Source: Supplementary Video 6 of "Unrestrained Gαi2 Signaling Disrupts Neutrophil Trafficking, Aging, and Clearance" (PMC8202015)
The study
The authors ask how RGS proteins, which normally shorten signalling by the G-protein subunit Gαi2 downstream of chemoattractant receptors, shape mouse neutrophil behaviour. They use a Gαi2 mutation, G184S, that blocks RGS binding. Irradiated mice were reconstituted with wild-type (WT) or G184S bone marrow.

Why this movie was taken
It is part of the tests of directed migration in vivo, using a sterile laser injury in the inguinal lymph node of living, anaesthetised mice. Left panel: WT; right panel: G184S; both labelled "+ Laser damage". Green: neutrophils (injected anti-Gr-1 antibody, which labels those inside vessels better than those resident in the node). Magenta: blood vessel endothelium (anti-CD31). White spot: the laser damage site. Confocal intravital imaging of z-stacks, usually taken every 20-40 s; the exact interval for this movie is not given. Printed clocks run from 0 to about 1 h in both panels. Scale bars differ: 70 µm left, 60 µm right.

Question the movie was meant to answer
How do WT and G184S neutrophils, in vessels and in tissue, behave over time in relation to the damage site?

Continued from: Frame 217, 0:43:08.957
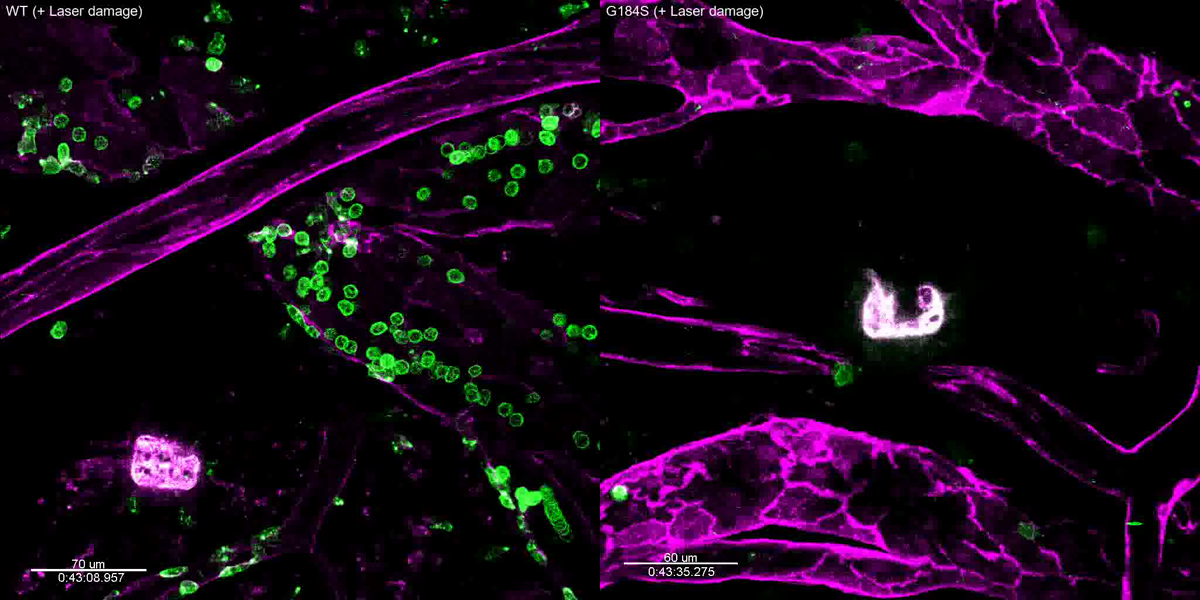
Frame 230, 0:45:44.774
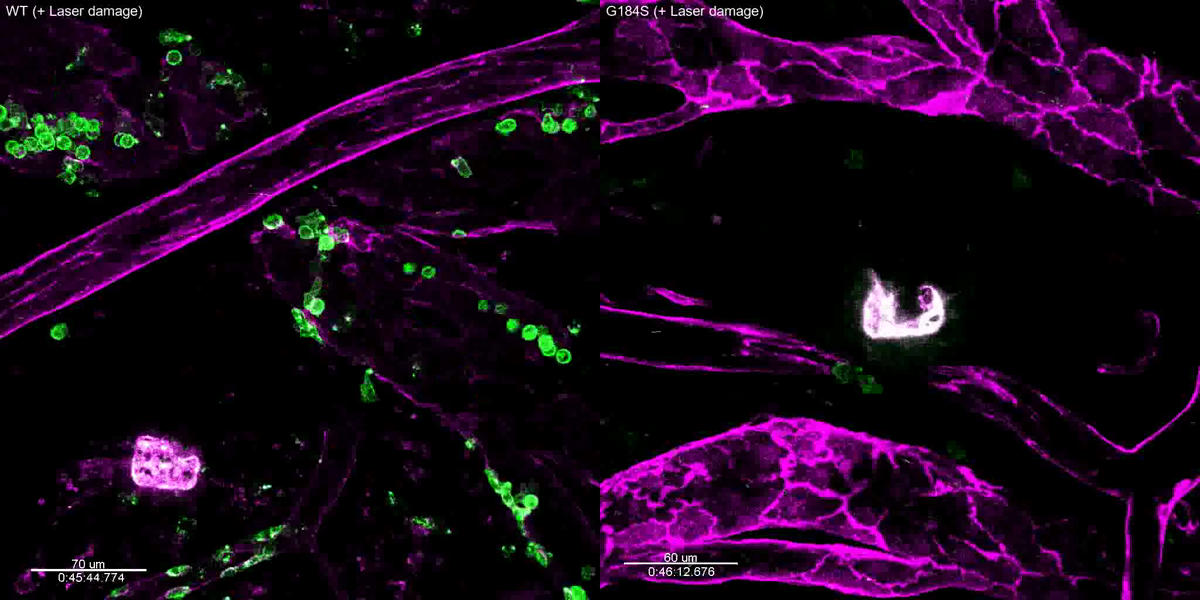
A WT neutrophil now gives the best evidence yet of leaving the broad vessel toward the burn. The cell that arrested on the lesion-facing wall at 39 minutes holds its place for about 6 minutes, then pushes a first protrusion outside at 44:45. By 45:45 its body lies roughly 15 µm onto the tissue side of the CD31 outline, while its bright end stays at the wall. That is the shape expected late in diapedesis, when the leading edge has crossed and the uropod still has to be pulled through; in other venules the rear is likewise held at the outer wall for a time (PMC10431918). It has not yet detached.

Rollers still come and go in under a minute, clearing after 45:21 but leaving the fork cluster and an elongated cell newly arrested in the upper branch since about 44:57. A faint cell with a bright spot appears some 45 µm from the burn, near the small vessel, but none newly reaches it.

In G184S, a bright cell pauses about a minute in the upper vessel, then leaves. At the slender vessel's broken end two faint cells are distinguishable again, so the missing partner was probably overlapping or out of focus. Neither touches the burn.

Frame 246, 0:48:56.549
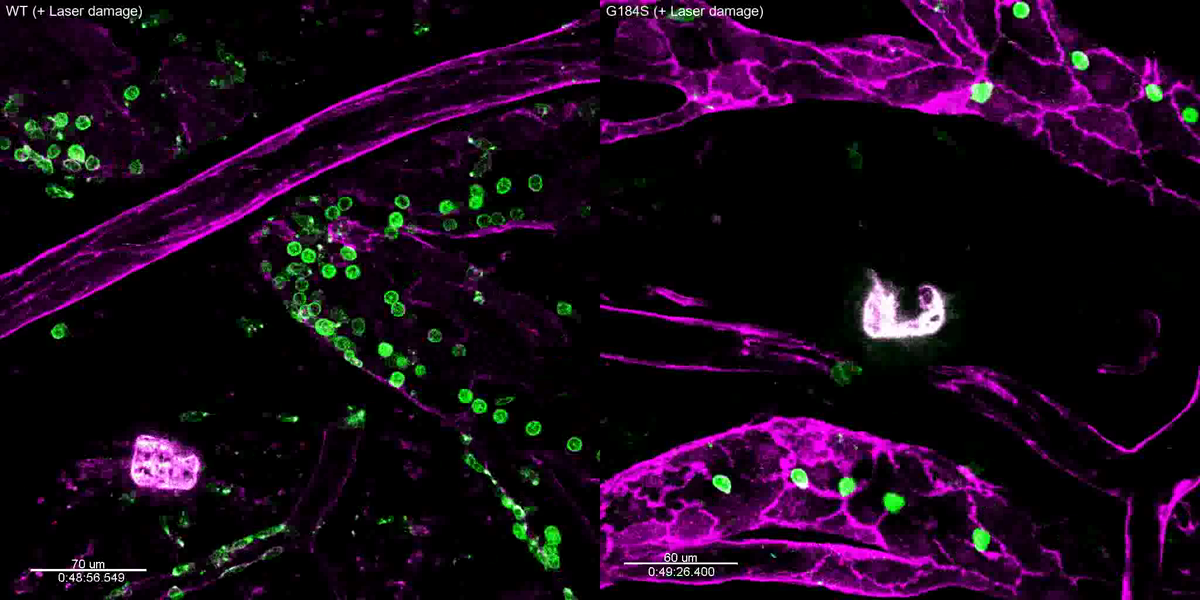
A WT neutrophil now completes what looked like late diapedesis at 45:45, and it is not alone in the tissue. Its bright end lets go of the lesion-facing wall after about 46:20, and by 48 minutes the whole cell lies in tissue, having advanced about 20-25 µm with that end still trailing. This strengthens the uropod reading: rear retraction was probably the slow last step. It then pauses near the upper end of the small vessel. A second bright-tailed cell appears just ahead of it by 47 minutes, and a third, dimmer one elongates above the burn. The faint cell near the small vessel closes about 40 µm on the burn at some 10 µm/min, its front now almost at the lower edge, and another sets out from beside the small vessel's lower arm after 48 minutes. Recruitment is therefore no longer single-file, though still no swarm forms.

In G184S, a neutrophil creeps about 45 µm down a branch in just over two minutes, slowing near the lesion-facing side of the upper vessel. Several round cells appear in both vessels by 49:26, so few cells partly means intermittent delivery; whether they adhere is unclear. No exit or contact with the burn is seen, and only one of the faint pair remains clearly visible.

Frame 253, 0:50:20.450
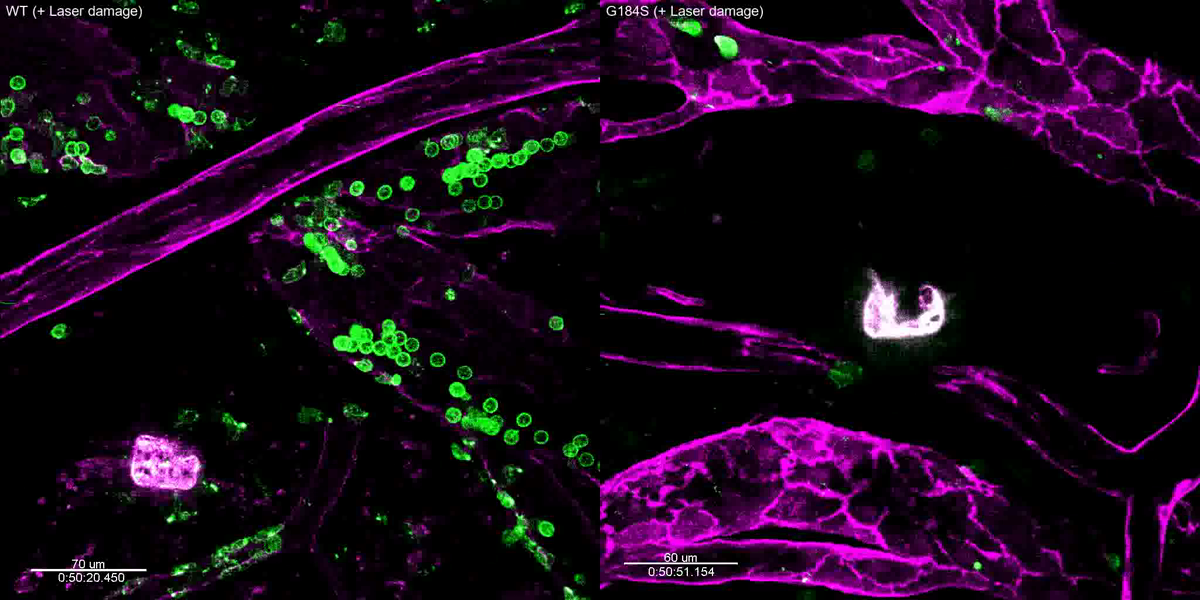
WT neutrophils now travel toward the burn as a loose line. Four bright-tailed cells are spread between the broad vessel and the lesion; the second from the front covers about 18 µm in a minute straight toward the burn, while the leader creeps to within about 20 µm of its upper edge. A further cell lies almost against the lower edge and another approaches from the small vessel. This is directed recruitment of several cells at once, though not yet a dense swarm. The cell whose exit I followed has barely advanced.

In the blood, rollers come back from another brief lull moving more slowly. The broad vessel is thinned at 49:32, then refills, and by 50:20 the spaced profiles have become tight chains of overlapping rings. If each chain is one cell caught in successive z-slices, closer spacing means less travel per slice. Selectins and partly activated integrins slow rolling before arrest in other venules, but a dip in blood flow would do the same. The spread cells at the fork and wall persist.

In G184S, the round cells at 49:26 have nearly all gone by 49:50, so they were mostly passing through. The one at the lesion-facing side of the upper vessel stays longer, then dims after 50:27, without clear exit. The burn remains uncontacted.

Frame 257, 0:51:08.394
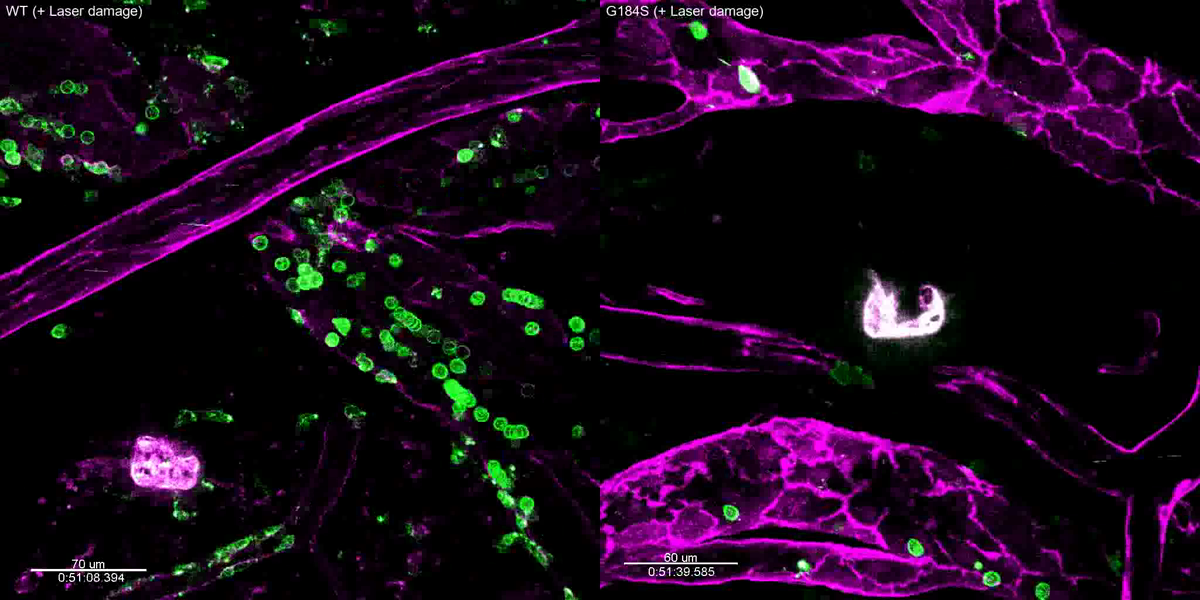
WT neutrophils are leaving the two vessel branches at different rates. By 50:44 the tight chains have gone from the upper branch, so most of those slow rollers never arrested, while the lower branch still carries tightly overlapping rings along its lesion-facing side. Flow may have recovered in only one branch, or the lower branch's endothelium may hold cells better. Two round cells that lodged on that wall by 50:44 are still there at 51:08, one turning angular as if starting to spread. They extend the line of attached cells beside the older wall cells, but none crosses. In tissue, the exited cell hardly moves, but the fast follower advances another 8 µm or so and comes up behind the leader just above the burn. Two neutrophils meeting close to dead tissue is where a relay of attractants could begin.

In G184S, a neutrophil in the upper vessel elongates and slides about 20 µm toward the lesion-facing wall in 48 seconds, too fast to separate crawling from slow rolling. A second lags behind it. Round cells enter the lower vessel by 51:39, consistent with intermittent delivery. Two faint cells are visible again at the slender vessel's broken end, supporting overlap or focus rather than departure; neither reaches the burn.

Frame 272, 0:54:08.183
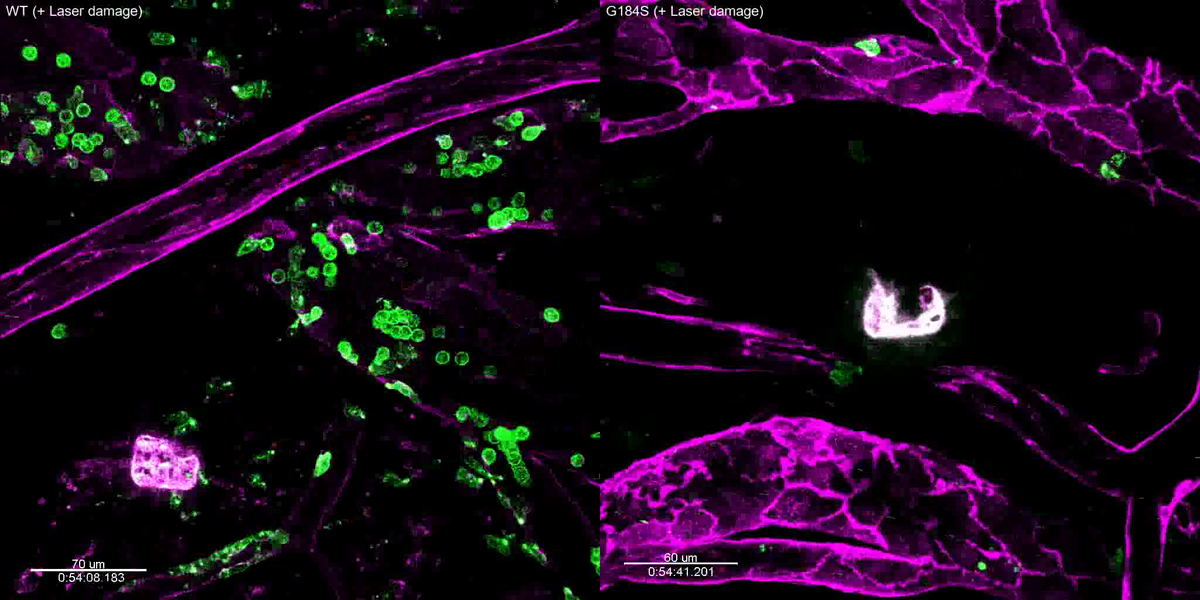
WT neutrophils are now collecting around the burn. The two that met above it touch, move down together and by 54:08 lie within about 5 µm of its upper edge; a third sits flush against the lower right edge, and a fourth, coming from the small vessel, has pulled up to the bottom edge. A fifth, bright tail behind, closes from about 70 to 45 µm. The labelled area within 50 µm of the burn is now about five times that of 44-48 minutes. In other wounds, neutrophils that contact necrotic tissue and each other release LTB4 that recruits more (PMC7372224); that could be starting here, but the cluster stays loose.

Another bright neutrophil appears between 52:08 and 52:44 beside the exited cell and advances about 30 µm by 54:08. Its path runs mostly along the small vessel, gaining only some 15 µm on the burn, so it could be following that vessel rather than an attractant.

In the broad vessel, rollers clear by 51:32, but the two lodged cells I noted remain, one broadening.

In G184S, the elongated neutrophil reaches and flattens against the lesion-facing wall by 52:40, then disappears without visible exit. Another creeps about 20 µm along the upper vessel, while rows of probable rollers sweep through briefly. Its burn stays uncontacted.

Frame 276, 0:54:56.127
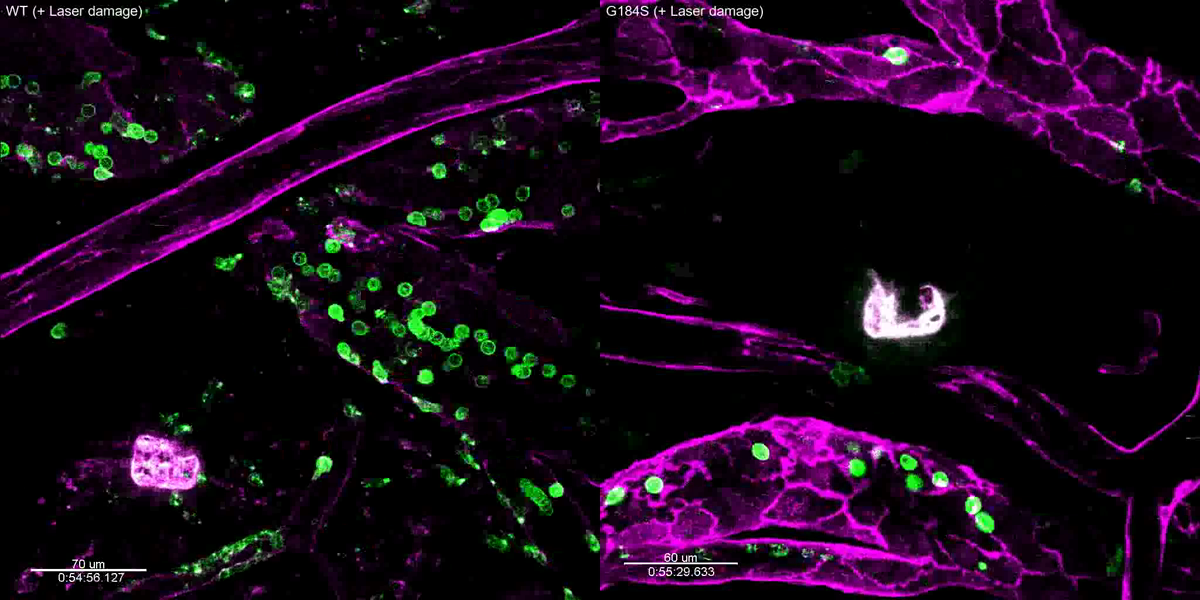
WT neutrophils that have reached the burn stay, while others behind them stop and start. The pair at its upper edge separates, one slipping closer to the lesion, and the cells at the lower right and bottom edges hold. The fifth cell gains roughly another 10 µm on the burn. By contrast, the fast cell I followed to 54:08 stalls beside the small vessel, a rounded body with a thin extension, and gains nothing. Another, just outside the CD31 outline at the fork, moves steadily away from the vessel, about 15 µm in 48 seconds and slightly nearer the burn. This could be a further exit, though I did not see it cross.

In the broad vessel, the ring clusters of 54:08 disperse and are replaced, so they were mostly slow rollers. Two round cells present by 54:32 stay in place to 54:56, suggesting new arrest, though only across two distinct images, because frames repeat in pairs.

In G184S, a burst of cells passes through the upper vessel by 55:05, then about nine suddenly occupy the lower vessel. Supply can clearly be substantial; whether these adhere is not yet known. The faint tissue neutrophils stay at the slender vessel's broken end, off the burn.

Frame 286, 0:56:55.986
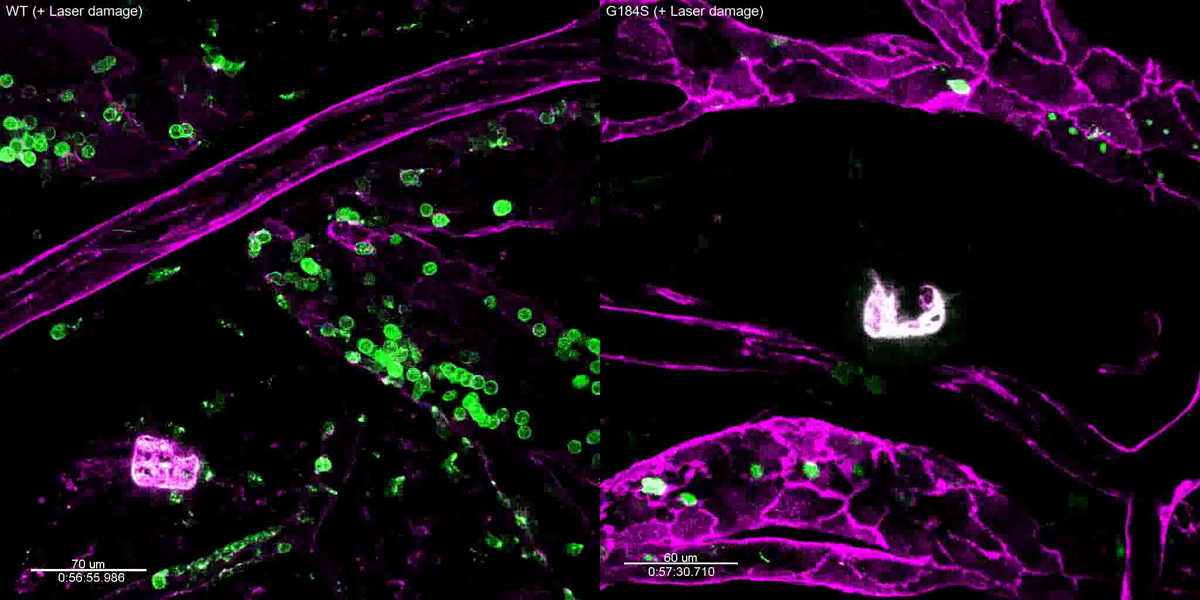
A WT neutrophil now completes a long walk to the burn. The bright-tailed cell I have followed since about 50:30 reaches the right edge at about 56:20 and joins the one already there, having covered some 70 µm at about 12 µm/min. That directness argues for attractant-guided steering. Other cells hold at the upper and bottom edges, and one more has stopped about 30 µm short, so neutrophils now sit around the burn singly and in a pair, not as a swarm.

Other WT tissue cells take a different course. The one just outside the fork pauses until about 55:56, then stretches and covers some 35 µm in a minute, mostly alongside the probable arteriole, so perivascular matrix may be guiding it. The fast cell stays stalled beside the small vessel. Rollers pass in shifting chains, ending in a dense pile-up near the lesion-facing wall, whose persistence is untested. A round cell lodges at the small vessel's end from 55:20.

In G184S, the burst in the lower vessel proves to be delivery, not arrest: the nine or so cells are nearly all gone by 56:05. One stays and crawls at about 11 µm/min, while another in the upper vessel creeps about 35 µm in two minutes and flattens. Adhesion and motility look intact; exit is not seen, and the faint pair remains off the burn.

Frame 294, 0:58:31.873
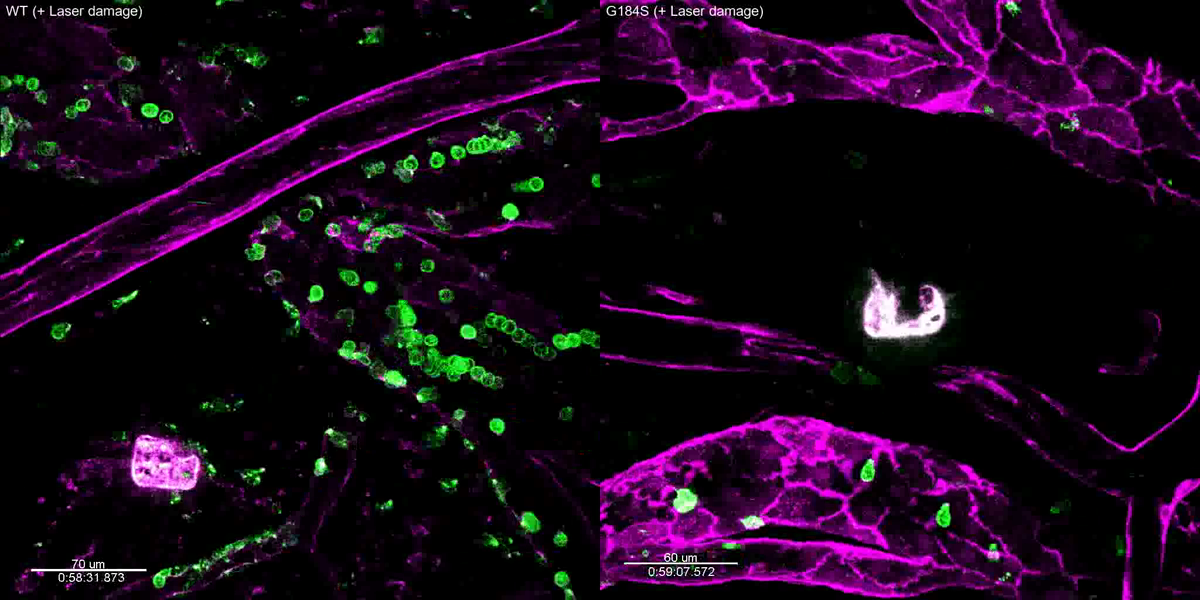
WT neutrophils give the pile-up at 56:55 its test, and it was mostly traffic: by 57:31 it has largely dispersed, and different cells replace it before another crowd builds at 58:31. Adhesion survives this turnover in a bright neutrophil on the lesion-facing wall from 57:31, a round one in the upper branch that shifts only about 5 µm, and the cell at the small vessel's end, now held for over three minutes. In tissue, labelled cells stay at the right, bottom and upper edges of the burn, and a new faint one crawls up to the cell waiting some 30 µm above it. The neutrophil following the probable arteriole keeps crawling, about 28 µm in 96 seconds, but gains only some 11 µm on the burn. That supports perivascular guidance, although a stationary neutrophil ahead of it could also attract it.

In G184S, bursts cross the lower, then the upper vessel and clear, since images repeat and cannot show arrest. One neutrophil still crawls at about 11 µm/min. The flattened upper cell creeps to the lesion-facing edge and dims, without a visible exit. Two teardrop-shaped cells at 59:07 could be polarizing or stretched by flow. The faint pair stays off the burn. WT thus has a loose collection at the lesion, G184S none.

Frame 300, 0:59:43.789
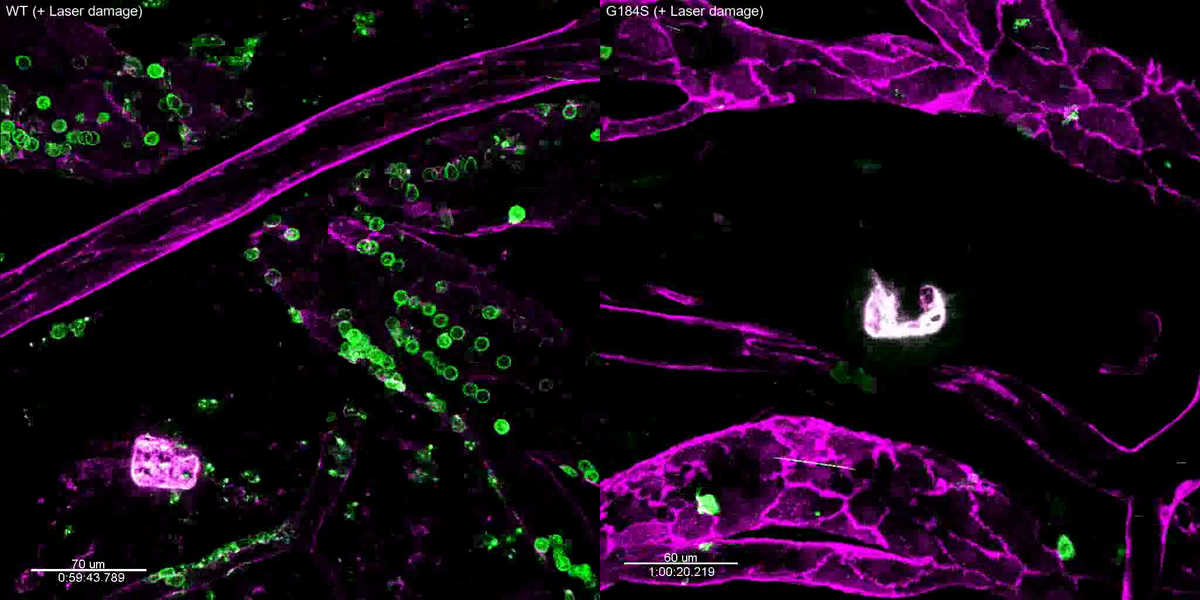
A WT neutrophil in tissue reaches another neutrophil rather than the burn. It accelerates to about 26 µm/min along the probable arteriole, covers some 32 µm, and by 59:43 touches the stationary cell ahead, gaining almost nothing on the lesion. This favours attraction by that cell, perhaps through LTB4, though perivascular guidance alone could also have led it there. At the burn itself, neutrophil label persists at the right and bottom edges and the cell waiting above it holds, while the uppermost one shrinks, as earlier arrivals did.

In the broad vessel, the crowd of 58:31 is gone within 24 seconds. A dense chain lines the lesion-facing wall by 59:19; its downstream part clears, while the part beside already attached cells remains. The round upper-branch cell holds, but the small-vessel cell fades to bright spots, so spreading, detachment or exit are all possible.

In G184S, the teardrop cells vanish within 24 seconds, so flow probably stretched or carried them. One bright cell creeps at roughly 10 µm/min as bursts cross the upper vessel.

After about an hour, neither burn has a dense swarm, but they differ: several WT neutrophils have left vessels and reached the lesion, whereas G184S cells adhere and crawl without visible exit or contact with the burn, from an unmatched supply.

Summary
Neutrophils answer sterile injury in steps: they roll on activated endothelium, arrest through integrins, crawl, cross the wall and steer through tissue by chemoattractant receptors acting largely through Gαi2.

In WT, a scout leaves the small vessel at about 3 minutes and touches the burn at about 7. Single cells follow at about 19, 23 and 30 minutes, and another settles near the edge by 43; those at the edge mostly fade on contact. Rollers meanwhile pass through the venule-like vessel in waves, mostly clearing within a minute, while labelled area there rises about fourfold, though repeated z-slice profiles inflate counts. A minority stays, lining the small vessel from about 12 minutes and the lesion-facing wall later. One neutrophil arrests at 39 minutes, breaches the wall at 44:45 and frees its rear after 46:20. Several more then cross the tissue at roughly 10-18 µm/min, and four or five reach the burn's edges between 50 and 57 minutes. They form a loose collection, not a swarm.

In G184S, supply comes in short bursts. Some cells adhere and crawl at roughly 10-20 µm/min, but no exit is seen. One faint tissue cell joins a stationary one at the broken slender vessel from about 40 minutes; none touches the burn.

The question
The movie answers it largely, as one example of each. WT neutrophils home to the damage site, singly at first (5:47, 22:58, 30:33) and then several together (50:20-56:32); labelled area within 50 µm of the burn rises about fivefold after 48 minutes. G184S neutrophils are sparser, adhere and crawl (33:54, 35-39 minutes), but show no visible exit, and none comes closer than the pair some 20 µm away (59:43). This fits prolonged Gαi2 signalling impairing recruitment and homing while sparing motility. It cannot prove it: there is one node per genotype, vessels, burns and neutrophil supply are unmatched, and the antibody may miss tissue neutrophils, although it does show extravascular cells of both genotypes in the study's cremaster movie.

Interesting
1. Adhesion depends on the vessel. The probable arteriole carries almost no neutrophils throughout, while the venule-like vessels on both sides of it fill and the small WT vessel gains a lasting lining. Venular adhesion molecules or lower shear could explain this. I am confident of the pattern, less of vessel identity. Test: stain smooth muscle, ICAM-1 and P-selectin, measure flow and block integrins.

2. WT arrival changes from single cells to a group after about 46 minutes. Early arrivals could have seeded an LTB4 relay, as in other wounds (PMC7372224), or supply through the vessel may simply have grown. One neutrophil also follows the arteriole to touch another cell instead of the burn (56-59 minutes), so several cues compete. High confidence in the change, low in the cause. Test: use a genetic neutrophil reporter, block LTB4 receptor BLT1 and normalize arrivals to vessel supply.

3. A G184S tissue cell moves to, and stays with, a stationary cell at the broken vessel end. Damaged endothelium or that neighbour may outcompete the burn as a target, or prolonged signalling may slow release. Low confidence, with two dim cells. Test: make matched burns on and off vessels in mixed WT/G184S chimeras, with differently coloured neutrophils.

